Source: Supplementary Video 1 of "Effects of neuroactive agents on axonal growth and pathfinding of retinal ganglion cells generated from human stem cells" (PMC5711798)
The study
The authors make retinal ganglion cells (RGCs) with long axons from human embryonic stem cells (hESCs, line KhES-1) and human induced pluripotent stem cells. Floating aggregates form optic vesicles, which are attached to coated dishes, where axons grow out radially. The cultures are then used to test how added or locally released factors affect the axons.

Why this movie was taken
It is part of the basic characterisation of the hESC-derived RGCs, before any test factor is applied, and examines axonal transport. Alexa Fluor 555-conjugated cholera toxin B, a fluorescent tracer, was injected into the central portion of the cell clump, and the culture was filmed live. Single panel; the tracer fluorescence is shown in yellow. The printed label W=625 is probably the detection wavelength in nm. The printed clock runs from 0 to about 2 min 4 s (301 frames, about 0.4 s apart if evenly spaced; some frames are repeats). Scale bar 5 µm. The direction of the cell clump in the field is not stated.

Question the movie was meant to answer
Does the tracer signal move along the axons, and if so, in what way and at what speeds?

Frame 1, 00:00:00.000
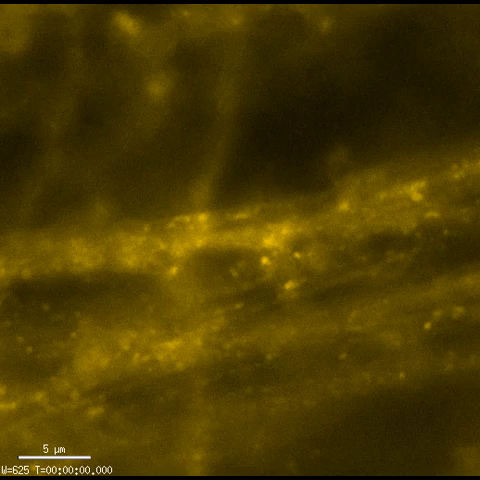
The retinal ganglion cells here have sent bundled axons out from the cell clump, and these axons already carry cholera toxin B taken up from the injection. The B subunit is known from other work to bind the ganglioside GM1 on neuronal membranes, enter by endocytosis and travel in membrane-bound carriers. Axonal microtubules usually point their plus ends toward the growth cone, so kinesins carry such organelles outward and dynein returns them toward the soma. The tracer therefore reports membrane traffic rather than any one organelle type, and the movie asks whether that traffic moves, and how fast.

In this frame several roughly parallel fascicles cross the field, joining and separating around darker gaps, and a fainter process meets the upper bundle at a steep angle. Labelled membrane gives them a diffuse glow, probably including axons above and below focus. Within it sit discrete puncta, many about half a micrometre across, plus brighter clusters in the upper and lower bundles. The puncta are probably endosomes or related carriers, some perhaps lysosomal, and the clusters may be paused cargo or simply overlapping axons. One frame cannot separate moving from stationary cargo, and with the clump's direction unknown, later movement cannot be called anterograde or retrograde.

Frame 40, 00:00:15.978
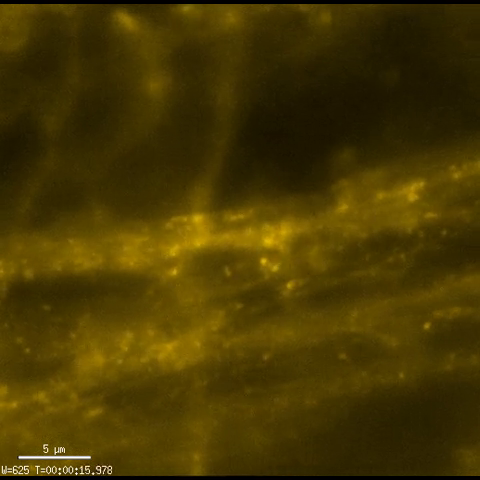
Cargo transport in these retinal ganglion cell axons looks intermittent, with carriers switching between run and pause. In the lower bundle, a bright cholera toxin B punctum is already running when the interval opens: it covers about 1.8 µm along the fibres at roughly 0.3 µm/s and stops by about 6 s. Beside the upper bundle another carrier does the opposite, holding its place for about 11 s and then travelling roughly 1.9 µm obliquely, broadly the same way along the fibres, to end next to a stationary punctum. Both pass through successive intermediate positions, so each is real displacement and not one spot fading as another appears.

The second run averages about 0.35-0.4 µm/s, a minimum because brief stops could be missed. Sudden starts and stops with a sustained direction suggest microtubule motors engaging and disengaging, after tethering or a stalled kinesin-dynein contest, though the movie does not show the motor. Nothing shows the two carriers beside the upper bundle fusing.

Most other distinct puncta stay within a fraction of a micrometre, including neighbours of both runners, so bulk flow or movement of a whole bundle cannot explain these runs. Much of the labelled cargo is therefore paused.

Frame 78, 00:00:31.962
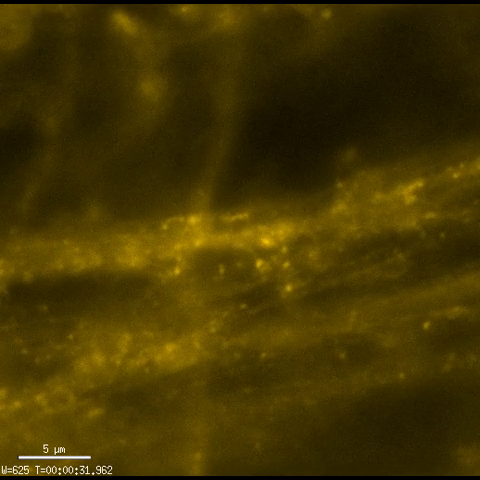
The retinal ganglion cell axons stay mostly in the paused state, with movement limited to short steps by individual carriers. The two puncta that came together beside the upper bundle part again: between about 0:20 and 0:24 one shifts roughly 0.6 µm away from the brighter one and stays there to the end, at up to about 0.3 µm/s, compatible with a brief motor-driven step. Their meeting was therefore probably a close pause rather than lasting fusion, although a fainter spot left between them means splitting of a labelled carrier is also possible.

Beyond the upper bundle, a cholera toxin B carrier brightens on a thin process at about 0:21. It drifts some 0.6 µm toward the bundle by 0:26, then turns and retreats about 1 µm by 0:32, near 0.15-0.2 µm/s each way. A reversal along one process fits opposing motors taking turns, but a loosely attached particle rocking in place could do the same.

The brighter punctum, the pair in the gap and a carrier above the lower bundle creep only about 0.3-0.5 µm in differing directions. Puncta in the fine fibres farther along barely move, again arguing against bulk flow.

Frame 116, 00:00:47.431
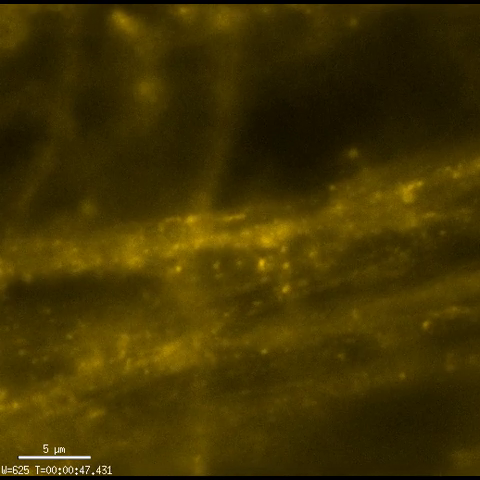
The axons remain mostly in the paused state, with a slower kind of displacement along single strands. On the outer edge of the upper bundle, a small carrier, a labelled cluster and a punctum farther along each advance about 0.4-0.65 µm in the same direction, only 0.03-0.04 µm/s. Just above the lower bundle, a small carrier creeps roughly 1 µm along the fibres the opposite way and fades, so its final position is less certain. Opposite movements in neighbouring fibres argue against drift of the whole culture.

Beyond the upper bundle, a blurred cholera toxin B spot ends about 2 µm from where it started, but it gets there by jumping forward, slipping back and jumping again. No process is visible under it, and it wandered by more than 1 µm before this interval, so a free or loosely tethered particle is likelier than a carrier making motor steps. The carrier on the thin process swings about 1 µm sideways at 0:37-0:39 and fades, so it too may be attached beside the process and not inside it.

Beside the upper bundle, one bright punctum barely moves while its flanking signal fades. Most other puncta shift under 0.5 µm.

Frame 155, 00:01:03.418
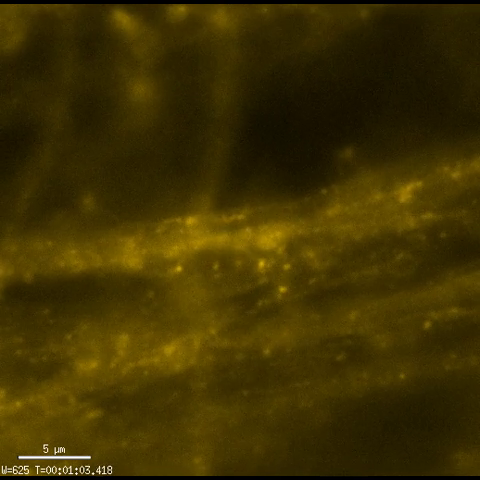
The retinal ganglion cell axons stay mostly in the paused state, and no distinct carrier makes a clear run like the earlier ones. The bright cholera toxin B puncta beside the upper bundle hold their spacing over 16 s, shifting by no more than about 0.2 µm. Such carriers are probably tethered or held by opposing motors, since free vesicles should wander further, though crowding in the axon could also confine them.

In the gap between the bundles, a small spot becomes distinct beside a bright carrier at about 0:51 and works its way some 1.1 µm from there along the fibres by 1:03, near 0.09 µm/s and unevenly. It could be a small carrier splitting from the larger one, or a separate one that had overlapped it.

Slow creep continues along the upper bundle. A small carrier at its outer edge advances a further 0.6 µm, about 0.04 µm/s, in the same direction as before, and a punctum farther along the edge moves 0.5 µm the same way. Puncta close to them stay put, which rules out drift of the whole culture and points to single strands, or their cargo, moving on their own. Faint puncta in the fine fibres come and go, so focus changes or faster dim cargo cannot be separated.

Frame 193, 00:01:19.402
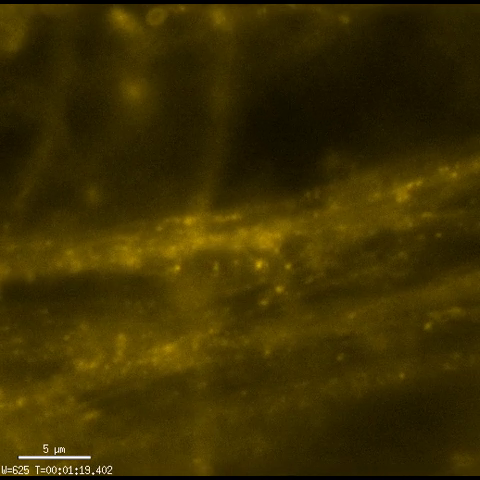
The axons still hold most cargo paused, but single strands and carriers keep moving. In the lower bundle, a cholera toxin B punctum runs again: from about 1:12 to 1:19 it covers roughly 1.4 µm along the fibres at 0.2 µm/s, while puncta around it barely move. At the outer edge of the upper bundle the small carrier speeds up, advancing about 1.1 µm at 0.07 µm/s.

Clusters along that edge shift 0.15-0.4 µm the same way, yet puncta less than a micrometre from one of them move under 0.1 µm. A bundle flexing as a whole would carry these neighbours together, so a thin axon sliding past its neighbours, or slow transport of its cargo, fits better. The movie cannot separate those two.

Beyond the bundle, a ring-like body about 1.3 µm across slides about 1.6 µm and a blurred spot near the outer edge about 1.2 µm, broadly the same way, while another blurred spot moves about 0.6 µm the other way. The ring could be a swollen endosome or varicosity with labelled membrane around an unlabelled interior, or a loose vesicle, though defocus can also make a ring.

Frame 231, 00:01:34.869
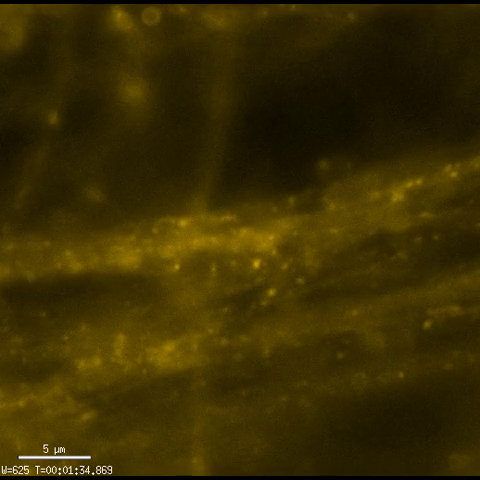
Most cargo in these axons is still paused, but a probable new run appears at the thin process beyond the upper bundle. A cholera toxin B carrier becomes distinct there at about 1:28 and by 1:34.9 has advanced roughly 1.3 µm along the process, away from the bundle. At about 0.2-0.25 µm/s it approaches the earlier runs and outpaces the creep, so a motor is a plausible driver. It also wavers sideways by about half a micrometre, so it may be attached to the process and not inside it. Its start is not resolved; it may have come into focus.

Clusters on the outer edge of the upper bundle move another 0.3-0.4 µm, leaving behind neighbouring puncta that hardly shift, so one strand is sliding or being carried within the bundle. The small carrier on that edge goes faster still, about 1.3 µm at 0.08 µm/s. Since it outpaces the clusters along the same edge, part of its movement is probably its own slow transport.

In the gap, the brighter carrier of a pair closes on its dimmer partner, narrowing their separation from about 1.4 to 0.9 µm. Flexing that carried both equally would preserve their spacing, so this suggests independent carrier movement, though the partner's fading makes its position less certain.

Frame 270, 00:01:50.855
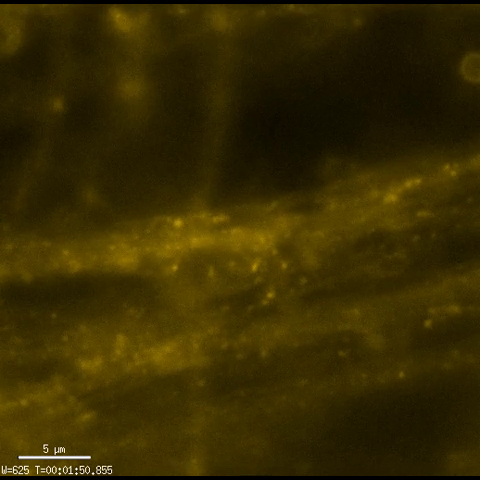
The axons again hold most cargo paused, and the largest new movement appears to lie outside them. A ring-like body over 2 µm across, labelled with cholera toxin B, enters the dark space beyond the upper bundle from about 1:42. It advances at roughly 0.2 µm/s, then halts after about 1:49. No process is visible around it, so it is probably a shed membrane vesicle or bleb carried by the medium, though a faint axon or a defocused particle remains possible. The smaller ring drifts against a neighbouring bright body and is no longer distinct, which also fits a loose vesicle.

The carrier at the thin process moves outward in one burst, about 0.9 µm within roughly a second near 1:39, then parks for about 8 s. A burst followed by a long pause is typical of motor-driven cargo, but just before 1:51 it swings about 0.8 µm sideways, as a particle tethered beside the process might.

Along the outer edge of the upper bundle the small carrier glides a further 1.3 µm at 0.08 µm/s and clusters advance 0.3-0.4 µm, while puncta beside one of those clusters move under 0.1 µm. That again fits sliding of one strand, or slow transport along it, and not flexing of the whole bundle. Lower-fibre puncta hardly move.

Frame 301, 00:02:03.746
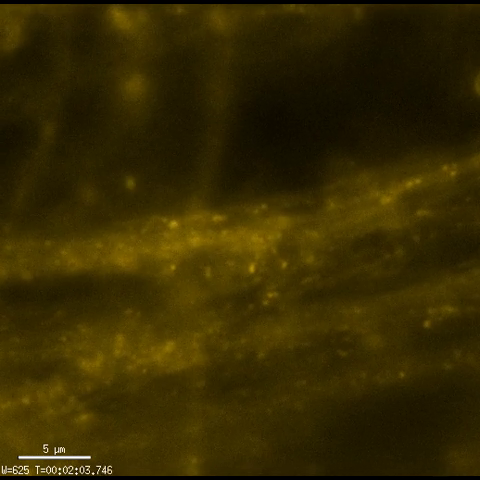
The axons' own cargo stays mostly paused, while the fastest displacement of the movie occurs beyond the upper bundle and is not transport. A compact cholera toxin B spot appears against a blurred one by about 1:55, hovers around it for some 4 s, then leaves. It zigzags toward the bundle, doubling back repeatedly, with successive jumps of about 1-2.3 µm per half second and changing focus as it goes. No process lies along this path, so it is almost certainly a free particle jostled in the medium. The large ring also withdraws toward the edge of view.

The thin-process carrier fades at about 1:53. A spot reappears at about 1:58 close to where it was lost and moves steadily toward the bundle, about 2 µm along the process in 3 s, or 0.6 µm/s, before stopping. That is probably the same carrier reversing.

The outer-edge carrier of the upper bundle moves another 0.7 µm and its clusters about 0.3 µm, while lower-fibre puncta scarcely move. Overall, the clearest runs along fibres are brief, at roughly 0.2-0.6 µm/s, with their anterograde or retrograde direction unresolved.

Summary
Retinal ganglion cell axons take up cholera toxin B, which from other work binds GM1, enters by endocytosis and rides in membrane carriers hauled by kinesin and dynein along microtubules. In sister cultures made from human iPSCs, colchicine blocks its transport (PMC4322369). Here the tracer fills the fascicles diffusely and marks many puncta, most of them paused throughout. Fast movement comes in short bouts. In the lower bundle one carrier runs 1.8 µm by 0:06, and a carrier there runs 1.4 µm from 1:12 to 1:19. Beside the upper bundle, one waits about 11 s, runs roughly 1.9 µm by 0:16 and stops beside another; the two separate again at 0:20-0:24. A carrier at a thin process moves outward from 1:28, jumps at 1:39, parks, and probably returns at 1:58-2:01. Slow movement is continuous: a small carrier on the outer edge of the upper bundle glides about 6 µm in one direction from 0:16 to the end. Clusters along the same edge shift about 2 µm, passing puncta beside them that barely move. Beyond the bundle, ring-like bodies (from about 1:07) and a zigzagging spot (from 1:55) are probably outside the axons. Motors, microtubules and carrier identity are inferred.

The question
The movie answers this partly. Tracer-bearing carriers do move along the fibres, in two ways. Stop-and-go runs by discrete puncta average about 0.2-0.4 µm/s (to 0:06, to 0:16, 0:20-0:24, 1:12-1:19, 1:28-1:35), and the thin-process carrier reaches about 0.6-0.9 µm/s for one to three seconds, although it may lie on the process and not in it. Slow gliding runs at about 0.03-0.09 µm/s and could be cargo transport or sliding of a single strand. After 0:15 no distinct punctum in the bundles sustains more than about 1 µm/s for 4 s, though briefer or dimmer cargo could be missed. This resembles resting hippocampal axons, where most cholera toxin B carriers appear stationary and stimulation adds fast ones of 1.0-2.5 µm/s (PMC5427517). The fastest displacement, jumps of up to 4.5 µm/s near 2:00, is erratic and off any process, so it does not count. Both runs in the lower bundle and the long run beside the upper one go the same way as the slow glide, but the unknown clump direction leaves anterograde and retrograde unresolved.

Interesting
First, movement within the upper fascicle is strand by strand. Two clusters about 15 µm apart on its outer edge both shift roughly 2 µm the same way between 0:00 and 2:03.7, and one pulls away from puncta under a micrometre off that move only 0.2-0.4 µm. The edge carrier goes three times as far. A thin axon sliding under tension or slow organelle transport could do this; confidence is high for the shift, low for the cause. Labelling the plasma membrane and microtubules, then comparing dynein or kinesin inhibition with myosin II inhibition, would test it.

Second, much cargo stays parked for two minutes, and one carrier stops beside another and then leaves. Docking sites or lysosomal stations could hold it, but chance overlap is possible. Confidence is moderate for pausing, low for docking. Co-imaging Rab5, Rab7, LAMP1 and microtubules, or depolarising the cells to see whether parked cargo is released, would help.

Third, ring-like bodies of about 1.3-2.4 µm and the wandering spots could be shed, GM1-rich vesicles, though varicosities or defocused particles remain possible for the rings. Confidence is high that the zigzagging spot is free, low for the rings' origin. Volumetric imaging with a membrane dye, or gently exchanging the medium, would show whether they are free.

